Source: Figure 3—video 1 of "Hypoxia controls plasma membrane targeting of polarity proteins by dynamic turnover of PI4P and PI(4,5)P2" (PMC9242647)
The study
The authors image living Drosophila ovaries and cultured human cells with fluorescent lipid and ATP sensors during low oxygen or ATP inhibition and recovery, and test the role of the kinases that make PI4P.

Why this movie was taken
It tests the joint knock-down of three PI4-kinases (PI4KIIα, FWD and PI4KIIIα; "PI4K-3KD"). A dissected ovary is imaged ex vivo by confocal microscopy in a gas-flushed chamber, first in hypoxia (0.5% O2), then in normal air. The follicle epithelium is mosaic: RNAi cells are marked by RFP (magenta); unmarked neighbours are wild-type controls. All cells express P4M×2::GFP (green), a sensor that binds PI4P, a lipid of the plasma membrane and of intracellular membranes such as endosomes and Golgi. Left panel: both channels; right panel: GFP alone, same field. The printed clock (hr:min:sec) runs from 00:00:00 to 01:37:10. The time of the gas switch is not given; the clock changes from white to blue, meaning not stated. No scale bar is visible in the supplied frames.

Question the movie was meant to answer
How does the distribution of the PI4P sensor change over time during hypoxia and reoxygenation, and does it differ between PI4K-3KD and wild-type cells?

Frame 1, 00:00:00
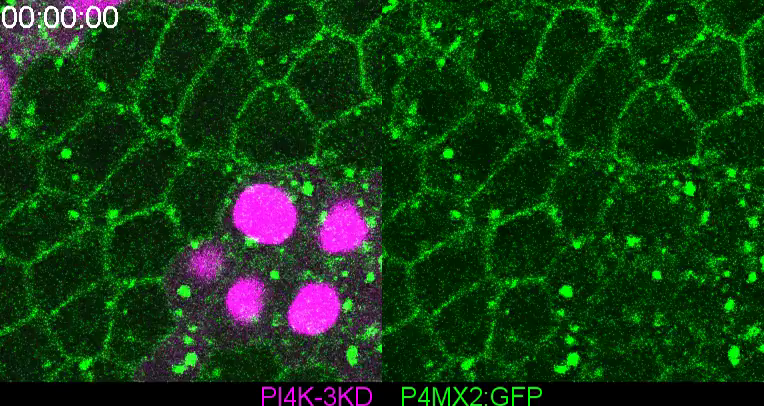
The follicle epithelium maintains PI4P by continual synthesis and turnover. PI4-kinases use ATP to phosphorylate phosphatidylinositol, while phosphatases and conversion to PI(4,5)P2 draw the product down. In other work, PI4KIIIα mainly supplies the plasma membrane, whereas FWD and PI4KIIα act mostly on Golgi and endosomal membranes. Along with PI(4,5)P2, PI4P gives the inner plasma membrane much of its negative charge, which helps hold polybasic proteins there. Low oxygen should limit ATP, so the experiment asks whether this pool collapses and recovers, and which kinases sustain it.

At the start, wild-type cells hold a substantial plasma-membrane PI4P pool: P4M×2::GFP outlines nearly every cell, with a few bright intracellular puncta and little cytosolic signal. Hypoxia has therefore not visibly emptied their membranes yet. The RFP-marked PI4K-3KD cells already differ, as their shared borders carry almost no sensor, so the kinases are needed for this pool even before any visible hypoxic response. These cells instead contain more, often larger puncta, probably Golgi or endosomes. Their PI4P may come from residual kinase activity, but the brightness could also reflect sensor freed from the plasma membrane and redistributed to remaining sites, so it need not mean more PI4P there.

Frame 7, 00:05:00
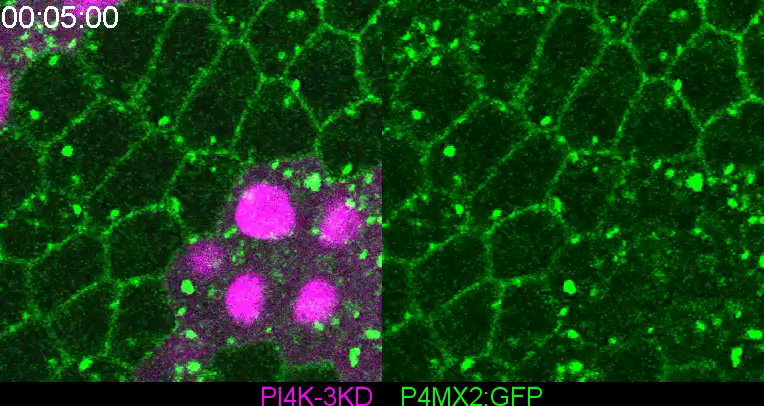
Energy may already be falling in the PI4K-3KD cells, because their nuclei begin to lose RFP to the cytoplasm. Cytoplasmic RFP is flat for two minutes, then climbs steadily to about 1.4 times its starting level by 5 minutes, while several nuclei fade and look smaller. A focus shift could shrink the nuclear profiles but would not easily give this steady gain throughout the clone. If the RFP is actively imported, import is probably weakening, but ATP is not measured here.

Wild-type cells still maintain their plasma-membrane PI4P: P4M×2::GFP outlines them continuously through these five minutes, without a sustained loss or a matching rise in cytosolic sensor. PI4P synthesis may tolerate an early fall in ATP, or turnover is slow enough that the pool outlasts it.

The knock-down cells also keep their starting pattern of sensor, with shared borders almost bare and bright puncta persisting, so their defect is stable so far. Many smaller puncta shift or come and go in both genotypes, as expected of mobile endosomes or Golgi elements, while some large ones barely move.

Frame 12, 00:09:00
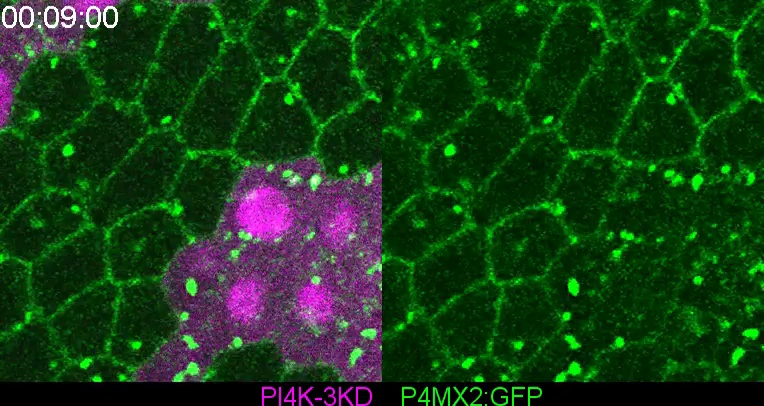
The knock-down nuclei keep losing RFP to the cytoplasm. Minute by minute the nuclei dim while the surrounding cytoplasm brightens, nearly doubling its starting level by 9 minutes, and the largest nucleus fades while keeping nearly the same outline. Focus drift may still contribute to the smaller, blurring nuclei, but it does not explain the cytoplasmic gain. If this RFP carries a nuclear import signal, the leak probably means that import, which depends on the Ran-GTP gradient and so on cellular energy, no longer keeps pace with passive exit. ATP itself is not measured here, and the unmarked wild-type cells cannot report this.

Wild-type cells nevertheless keep P4M×2::GFP along their borders, with no clear cytosolic rise, so plasma-membrane PI4P has not yet collapsed. Knock-down borders stay nearly bare. Their puncta persist and remain mobile, and one large cluster beside the clone edge separates into smaller bodies, so at least some intracellular membrane traffic or rearrangement continues.

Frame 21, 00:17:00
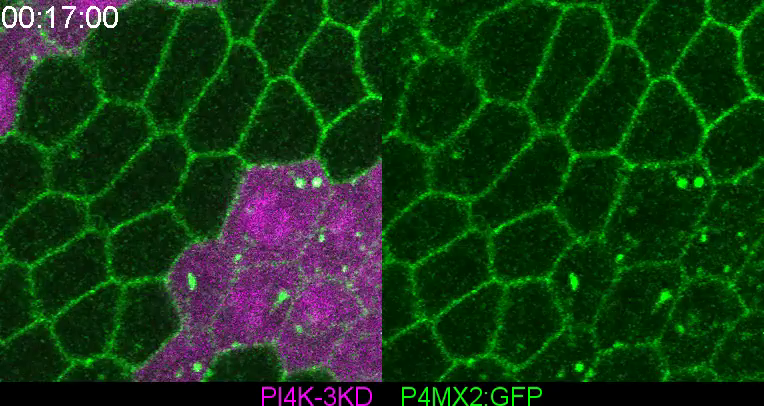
PI4P is being redistributed: intracellular pools lose P4M×2::GFP while the plasma membrane gains it, in both genotypes. In wild-type cells most puncta fade, mainly between 10 and 14 minutes, as the outlines become brighter and more continuous against a darker cytoplasm. Over the same minutes the PI4K-3KD cells acquire faint shared borders, visible from about 12 minutes, so their bare membranes are not a fixed defect as I suggested earlier.

Loss of Golgi or endosomal PI4P would probably free sensor to bind the plasma membrane. Alternatively, falling ATP may stall PIP5K while 5-phosphatases turn PI(4,5)P2 back into PI4P, which would add lipid even with the PI4-kinases depleted. The sensor alone cannot separate these. Focus drift may sharpen the borders, but several large bodies stay in view, including a round pair near the clone edge.

Nuclear RFP falls almost to the cytoplasmic level, strengthening the case for failing import and an energy decline.

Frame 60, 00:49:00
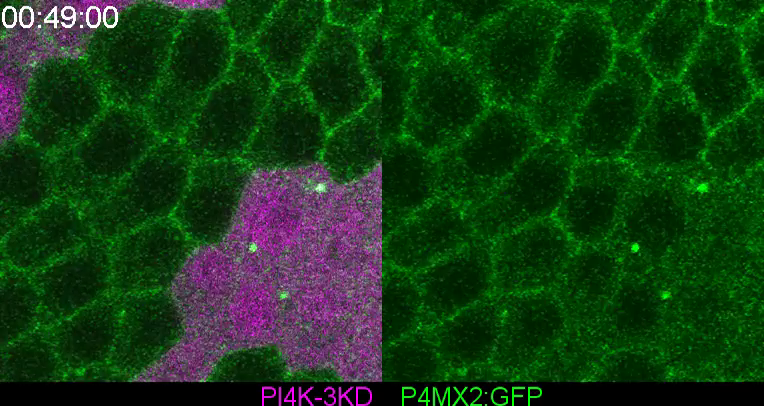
Plasma-membrane PI4P is now collapsing, first in the PI4K-3KD cells and then in their wild-type neighbours. The faint shared borders that the knock-down cells gained fade by about 28 to 33 minutes as P4M×2::GFP spreads through their cytoplasm. Wild-type outlines are still continuous at 38 minutes, then weaken. By 49 minutes they are broken along the clone flank beside its smallest RFP-marked nucleus, whereas cells across the edge where the round pair of PI4P-positive bodies sits are still almost fully outlined. Cytosolic sensor rises around dark nuclei that exclude it, even where outlines survive. This matching cytosolic gain argues for release from the membrane, although focus drift may blur some borders.

Probably ATP is now too low for PI4-kinases to replace PI4P lost to phosphatases, and the depleted cells fail first because they have less lipid or synthetic capacity. Touching the clone does not by itself speed the loss, since wild-type cells along its two edges differ. The earlier gain was therefore transient, as expected if a finite PI(4,5)P2 pool fed it.

Only a few bright knock-down puncta persist, so some intracellular PI4P outlasts the surface pool. Their nuclei stand out again partly because sensor now overlays the cytoplasm, so this is not evidence of restored import.

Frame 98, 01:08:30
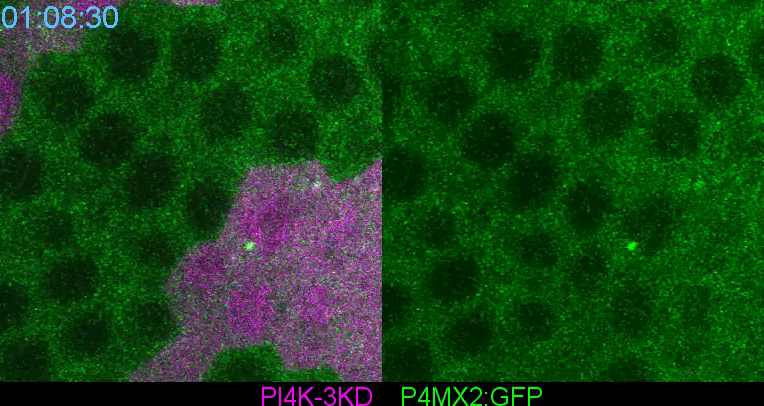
Wild-type cells have now lost essentially all detectable plasma-membrane PI4P, so the genotype difference is erased. Their remaining P4M×2::GFP outlines, strongest in the group beyond the clone edge where the round pair sat, thin at 54 minutes, survive as fragments at 60 and are gone by 65, leaving sensor diffuse in the cytoplasm around dark nuclei. The wild-type kinases therefore delayed the collapse but could not prevent it, probably because ATP is too low for synthesis while phosphatases continue to remove the lipid. The cells have not lysed: RFP still stops sharply at the clone edge, so the membranes remain intact barriers. Intracellular PI4P in the knock-down cells also dwindles, but one compact body stays bright, perhaps a compartment with slow PI4P turnover.

The clock turns blue after 65 minutes, possibly marking reoxygenation. From about 67 to 68 minutes P4M×2::GFP brightens by roughly 20% in much of the clone and the wild-type cells beyond that same edge, in cytosol and nuclei alike, while cells on the opposite side barely change. RFP rises by about 10% in the adjoining part of the clone. Because no membrane gains sensor, this is not PI4P recovery. It is more likely the fluorescent proteins responding to returning oxygen or a related pH change. Neither genotype has visibly restored its surface PI4P by 68:30.

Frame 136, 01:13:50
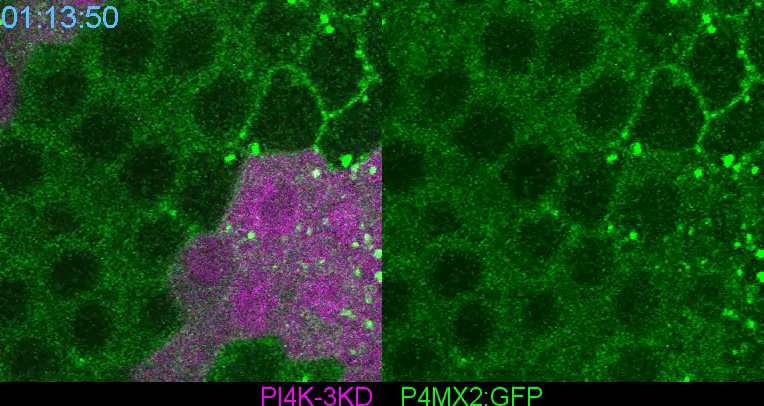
PI4P synthesis has restarted, which supports the blue clock marking reoxygenation. Wild-type cells at one side of the field recover first: a faint border appears at about 70 minutes, and by 73 continuous P4M×2::GFP outlines surround several cells beside and beyond the clone. Their cytoplasm darkens as the outlines brighten, so the sensor is moving from cytosol to membrane. Bright puncta join from about 72 minutes, so intracellular PI4P is probably recovering too.

PI4K-3KD cells on the same side gain many puncta, mostly in the last minute, but their shared borders stay bare. Free sensor was already abundant there, so these puncta probably mean new PI4P, made by residual kinase activity. The kinases' contribution thus shows again at the surface.

Cells farther away, of both genotypes, remain largely diffuse. Recovery spreads across the tissue regardless of genotype, probably following local return of oxygen and ATP, though neither is measured here.

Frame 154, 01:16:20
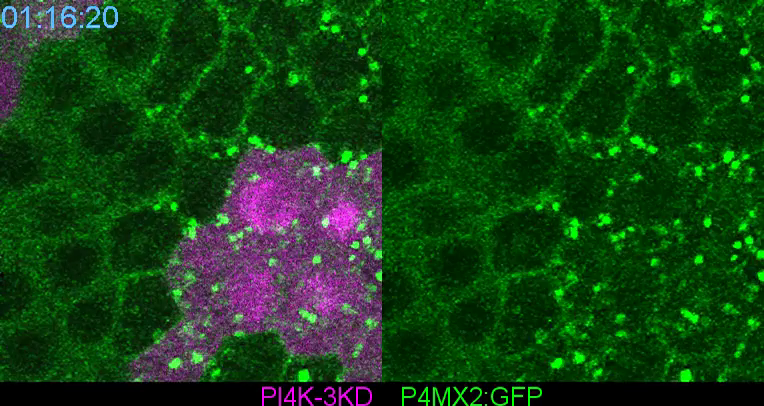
The recovery front is now crossing the tissue. Wild-type cells along the far side of the clone regain faint P4M×2::GFP borders from about 74:40, while those farthest away remain mostly diffuse. In the first cells to recover, the sharp outlines of 73:50 fade or break up within about a minute, leaving bright puncta. Surface PI4P therefore seems to overshoot and then fall, perhaps because PIP5K regains ATP and converts it to PI(4,5)P2, or because intracellular PI4P competes for sensor. Focus drift may contribute.

PI4K-3KD cells fill with puncta across the clone as their cytosolic sensor falls, yet their shared borders stay bare. Residual kinase activity thus appears to restore intracellular PI4P before, or instead of, the surface pool.

Nuclear RFP also returns: two knock-down nuclei brighten strongly by 76:20, and the initially dark nucleus near the clone edge fills in. This probably means that nuclear import has resumed, an independent sign that energy is returning.

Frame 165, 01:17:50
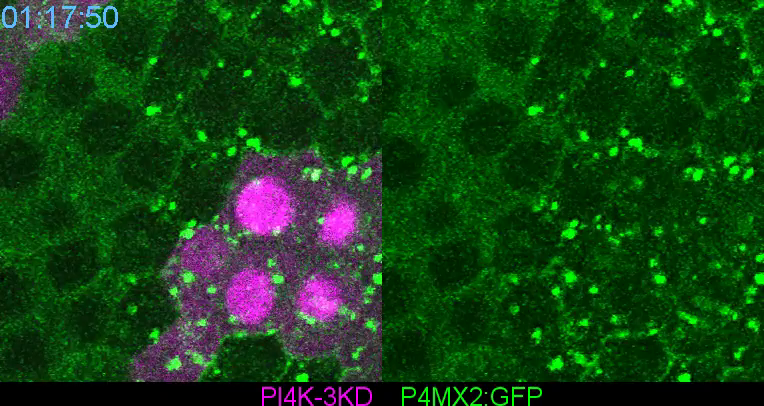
Nuclear import is now running strongly in the PI4K-3KD cells. Within 90 seconds, RFP concentrates in four nuclei while the surrounding cytoplasm dims, too fast for new RFP to be made and mature, so existing protein is probably being pumped back in as Ran-GTP recovers. The two nuclei that led are followed by the two beside them, and then, weakly, by one at the clone edge, matching the direction of the PI4P recovery front. Because these cells seem to have energy again, their still-bare shared borders probably reflect missing kinases rather than missing ATP. Their puncta persist.

In wild-type cells, the borders that had just returned beside the clone and in the first-recovering area fade to fragments, leaving puncta. A second group of cells repeating this rise and fall favours a real transient, perhaps PI4P being consumed to rebuild PI(4,5)P2, although focus drift could still contribute. The cells farthest from the clone still hold diffuse sensor.

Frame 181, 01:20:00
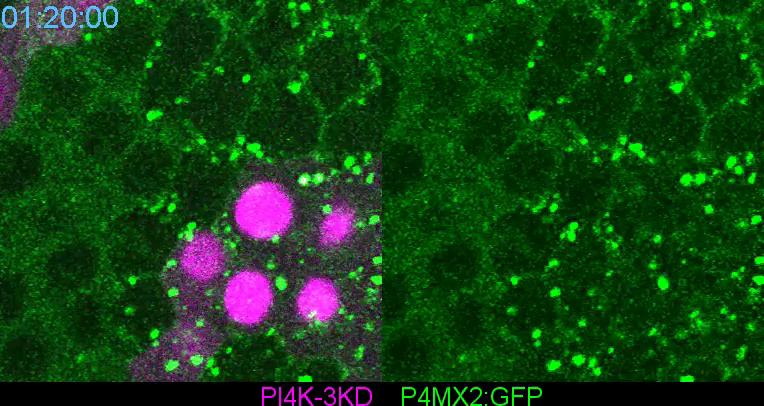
Nuclear import keeps advancing across the PI4K-3KD clone in the same order as before. The four leading nuclei fill further with RFP and the cytoplasm around them dims. The nucleus at the clone edge, only weakly filled at 77:50, stands out clearly by 80:00. The next knock-down cell along that edge is just starting: its cytoplasm, steady until about 79, begins to lose RFP, and a hazy nuclear signal appears within it by 80:00, so energy is probably returning cell by cell. The rightmost nucleus shrinks and softens slightly, more likely from focus drift than renewed leak.

Wild-type cells that recovered first now regain thin, partly continuous P4M×2::GFP borders, clearest by 80:00, so the earlier dip was not a lasting failure. PI4P synthesis may be catching up with its use for PI(4,5)P2. Wild-type borders enclosed by the clone instead keep fading, as expected if those cells are later in the same sequence. Knock-down shared borders stay bare despite strong import and abundant puncta, further supporting a kinase limit. Wild-type cells farthest from the clone remain diffuse.

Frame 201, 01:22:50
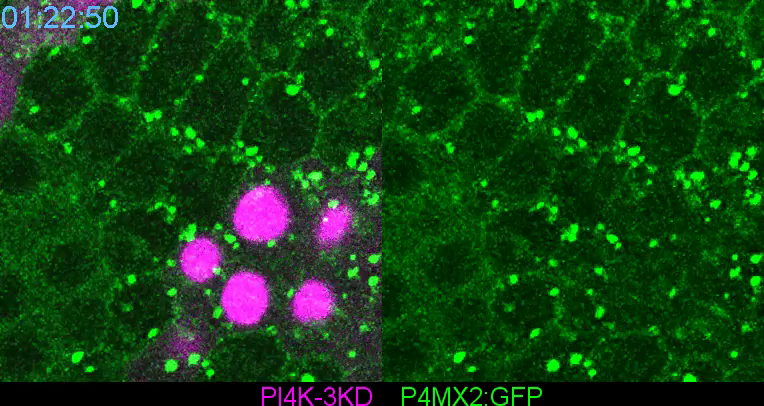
The recovery front now reaches wild-type cells farther from the clone, which rebuild plasma-membrane PI4P. Those toward the second RFP-marked patch were diffuse at 80:00. They gain faint P4M×2::GFP borders by about 81:00 and continuous ones by 81:50 as their cytoplasm darkens, so sensor is moving onto the membrane. Borders in the first-recovering area also persist and become more complete. Their second rise thus looks sustained, consistent with synthesis now matching consumption. Wild-type cells on the clone's far side, away from this group, remain mostly diffuse, with only faint borders.

In the PI4K-3KD clone, nuclear import follows the same path. The edge nucleus fills with RFP, mostly by 81:50, as its cytoplasm dims. The next cell along, the last in the sequence, loses about half of its cytoplasmic RFP over these three minutes, so import is now strong there too. Its nucleus looks weak probably because it lies mostly outside the optical section. Knock-down cells keep abundant puncta but bare shared borders, although wild-type cells that restarted later already have outlines. Delayed energy recovery therefore cannot easily explain the defect.

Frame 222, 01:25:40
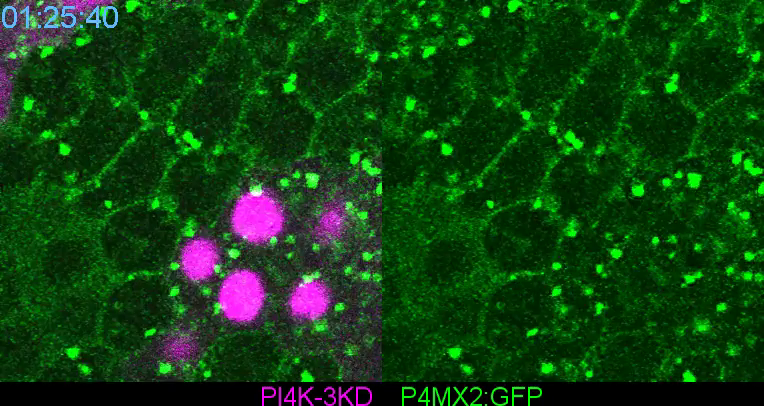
Wild-type cells on the far side of the clone are now recovering, as the previously diffuse cells next to it clear P4M×2::GFP from their cytoplasm and regain thin outlines, clearest by 85:20–85:40. Their immediate neighbours farther out still hold cytosolic sensor around dark nuclei. The change from cleared to diffuse cytoplasm falls at cell borders, so each cell seems to restart PI4P synthesis largely on its own schedule, probably as its own ATP recovers. In the earlier-recovering wild-type cells, surface PI4P persists as long, thin borders across the epithelium, supporting a sustained second rise.

PI4K-3KD cells keep abundant, mobile puncta but almost no sensor on shared borders, even as these later wild-type cells acquire outlines. Nuclear import seems essentially complete in every knock-down cell in view. The last cell to start has cleared its cytoplasmic RFP by about 83:30, so its still-dim nucleus probably lies off the optical section. The nucleus that led the refilling dims, partly recovers and dims again as its profile blurs, without RFP returning to its cytoplasm, so this is focus drift rather than leak.

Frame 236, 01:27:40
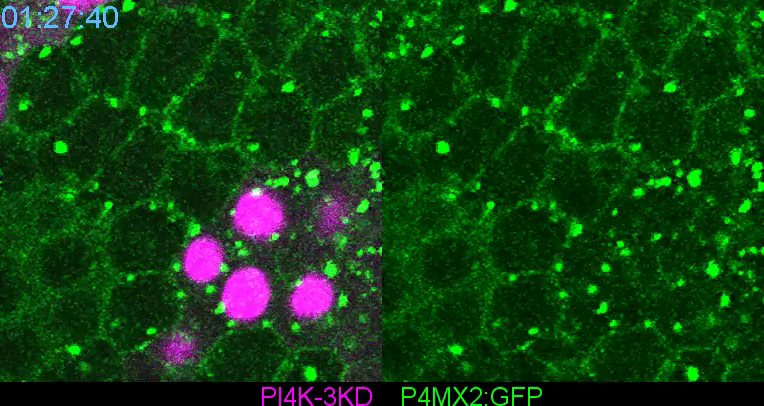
The last wild-type cells in view are now restarting PI4P synthesis. Those farther out on the clone's far side, still diffuse at 85:40, gradually lose cytosolic P4M×2::GFP and show faint, broken outlines by 87:40. Enough sensor remains around their dark nuclei to suggest that membrane PI4P is only partly restored. Once these cells begin, the sharp contrast with their cleared neighbours softens, as expected if cells differ mainly in when energy returns.

Earlier-recovering wild-type cells keep a connected network of thin borders. Individual stretches sharpen and fade, but there is no second general loss, so synthesis probably now balances consumption.

PI4K-3KD cells keep abundant puncta and still no clear shared borders, so longer reoxygenation has not rescued their surface pool. Four nuclei hold RFP steadily, indicating that import is maintained. The rightmost brightens until about 86:20 and then dims without matching changes in its neighbours, again favouring focus drift. The late-filling edge nucleus looks slightly more distinct, but any gain is small.

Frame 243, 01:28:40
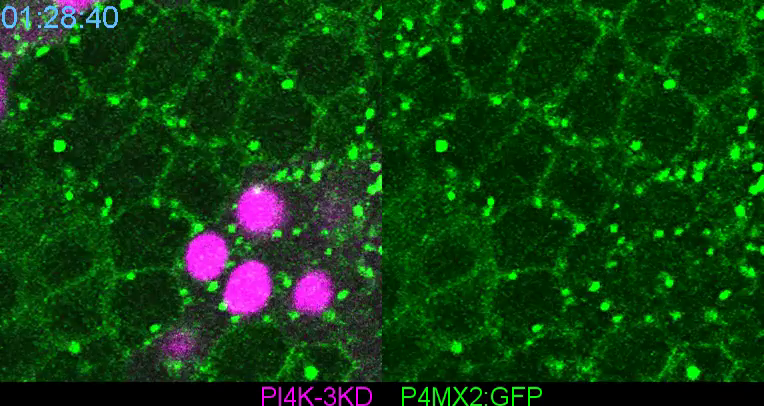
Wild-type cells on the clone's far side continue, slowly, to rebuild surface PI4P. By 88:30–88:40 their P4M×2::GFP outlines are somewhat more continuous, and their nuclei contrast less with the cytoplasm, although diffuse sensor remains, so recovery is still incomplete. Elsewhere the wild-type network persists, with individual stretches sharpening and fading but no general loss.

PI4K-3KD cells still have bare shared borders and abundant puncta. Near the clone's upper edge, a large PI4P-positive body and its neighbours resolve into a row of smaller bodies by 88:20, consistent with continuing endosome or Golgi rearrangement.

Four knock-down nuclei retain strong RFP, so import is maintained. The rightmost nucleus almost vanishes by 88:30, but it and the late-filling edge nucleus both brighten at 88:00 before dimming, favouring a shared focus change over leak. The edge nucleus's slight gain that I noted at 87:40 is therefore not reliable evidence of advancing import.

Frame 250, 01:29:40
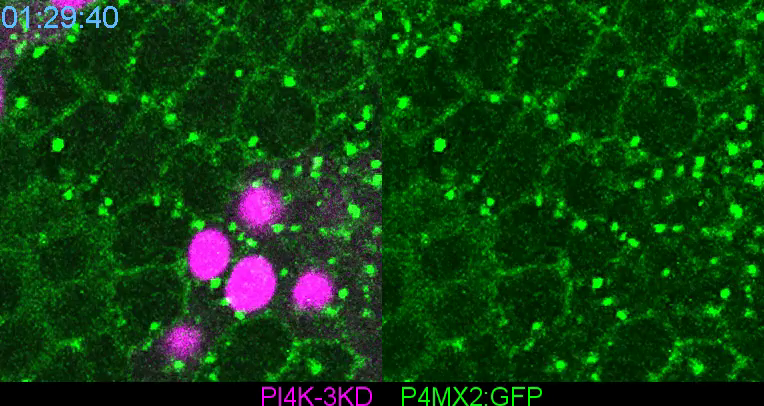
Most of the epithelium has reached a near-steady state in which the genotypes still differ, although recovery is not finished on the clone's far side. Wild-type cells elsewhere maintain a thin network of plasma-membrane PI4P. Individual stretches of P4M×2::GFP sharpen and fade within tens of seconds, but there is no general gain or loss, so synthesis probably still matches consumption. The late-recovering cells keep faint outlines around dark nuclei. Their cytosolic sensor drops only slightly this minute, but this continues a slow fall under way since about 85 minutes, so they are probably still moving PI4P sensor onto membranes.

PI4K-3KD cells still build no clear shared borders, while their puncta remain bright. Those along the clone's upper edge stay separate and shift against each other, whereas bodies beside two nuclei hardly move, so some compartments are mobile and others seem held in place.

Import shows no real change. The late-filling edge nucleus repeatedly brightens and dims within 10–20 seconds, and at 89:20 and 89:40 it strengthens as the largest nucleus softens. Such rapid, opposite changes favour slight tissue tilt or focus drift over import or leak.

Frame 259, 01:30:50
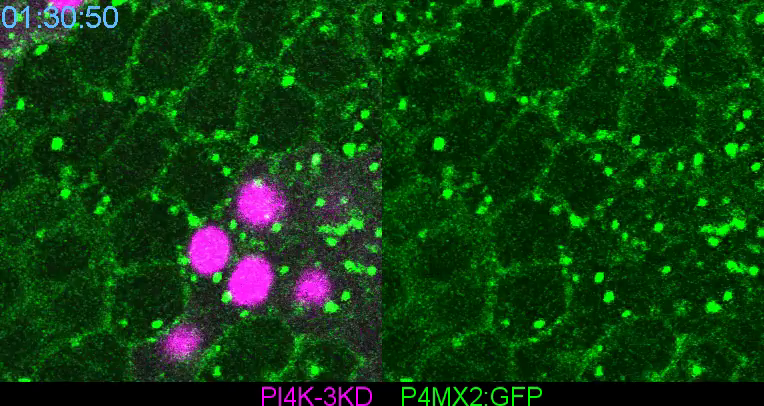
Most of the epithelium stays near its recovered steady state, and the main activity is rearrangement of intracellular PI4P-positive membranes in the PI4K-3KD cells. On the clone side away from the strongly filled nuclei, scattered bodies give way to irregular patches by 90:20, then to a bright, elongated cluster by 90:30 that persists at 90:50, with a smaller group beside it. Endosomes or Golgi elements are probably gathering or tethering there. Some may simply have entered the optical section, because the largest RFP-filled nucleus is narrower than before and the strong nucleus nearest the cluster fluctuates, without a clear cytoplasmic RFP gain, as a focus shift would produce. The cluster therefore does not show new PI4P synthesis.

Knock-down shared borders remain bare, so abundant intracellular PI4P still does not supply a detectable surface pool. Wild-type cells keep their P4M×2::GFP network, with stretches sharpening or broadening but no sustained gain. The late-recovering cells still hold cytosolic sensor around dark nuclei.

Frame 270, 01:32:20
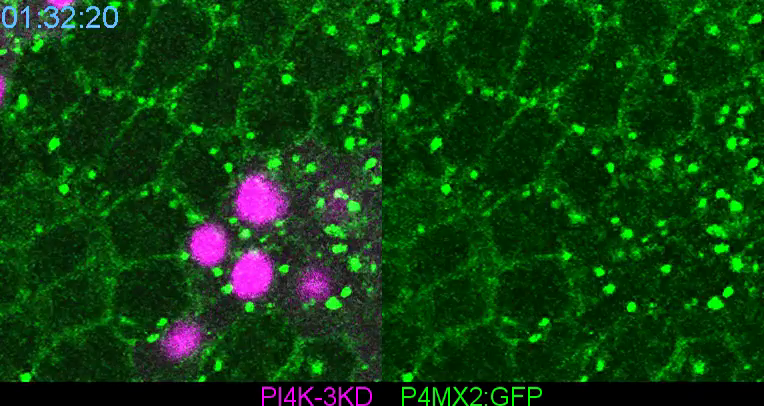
The PI4K-3KD cells keep rearranging their intracellular PI4P-positive membranes. The elongated cluster noted at 90:50 loosens by about 91:20 and is mostly separate, compact bodies by 92:20, so any gathering of endosomes or Golgi elements there was brief. Part of the change may be membranes crossing the optical section: the strong nucleus nearest them dims, brightens by 92:10 and dims again within 10 seconds, too erratic for import or leak. Their puncta remain abundant, yet shared borders stay bare, so the surface defect persists.

Wild-type cells maintain their thin plasma-membrane network. The late-recovering cells on the clone's far side still showed cytosolic P4M×2::GFP around a dark nucleus at 91:10. By 92:10–92:20 their outlines look more connected and that nucleus contrasts less. Their excess of cytosolic sensor over recovered neighbours is now about a third smaller than at 85 minutes, after a steady decline, so PI4P recovery is probably continuing slowly and a momentary focus shift is not a sufficient explanation.

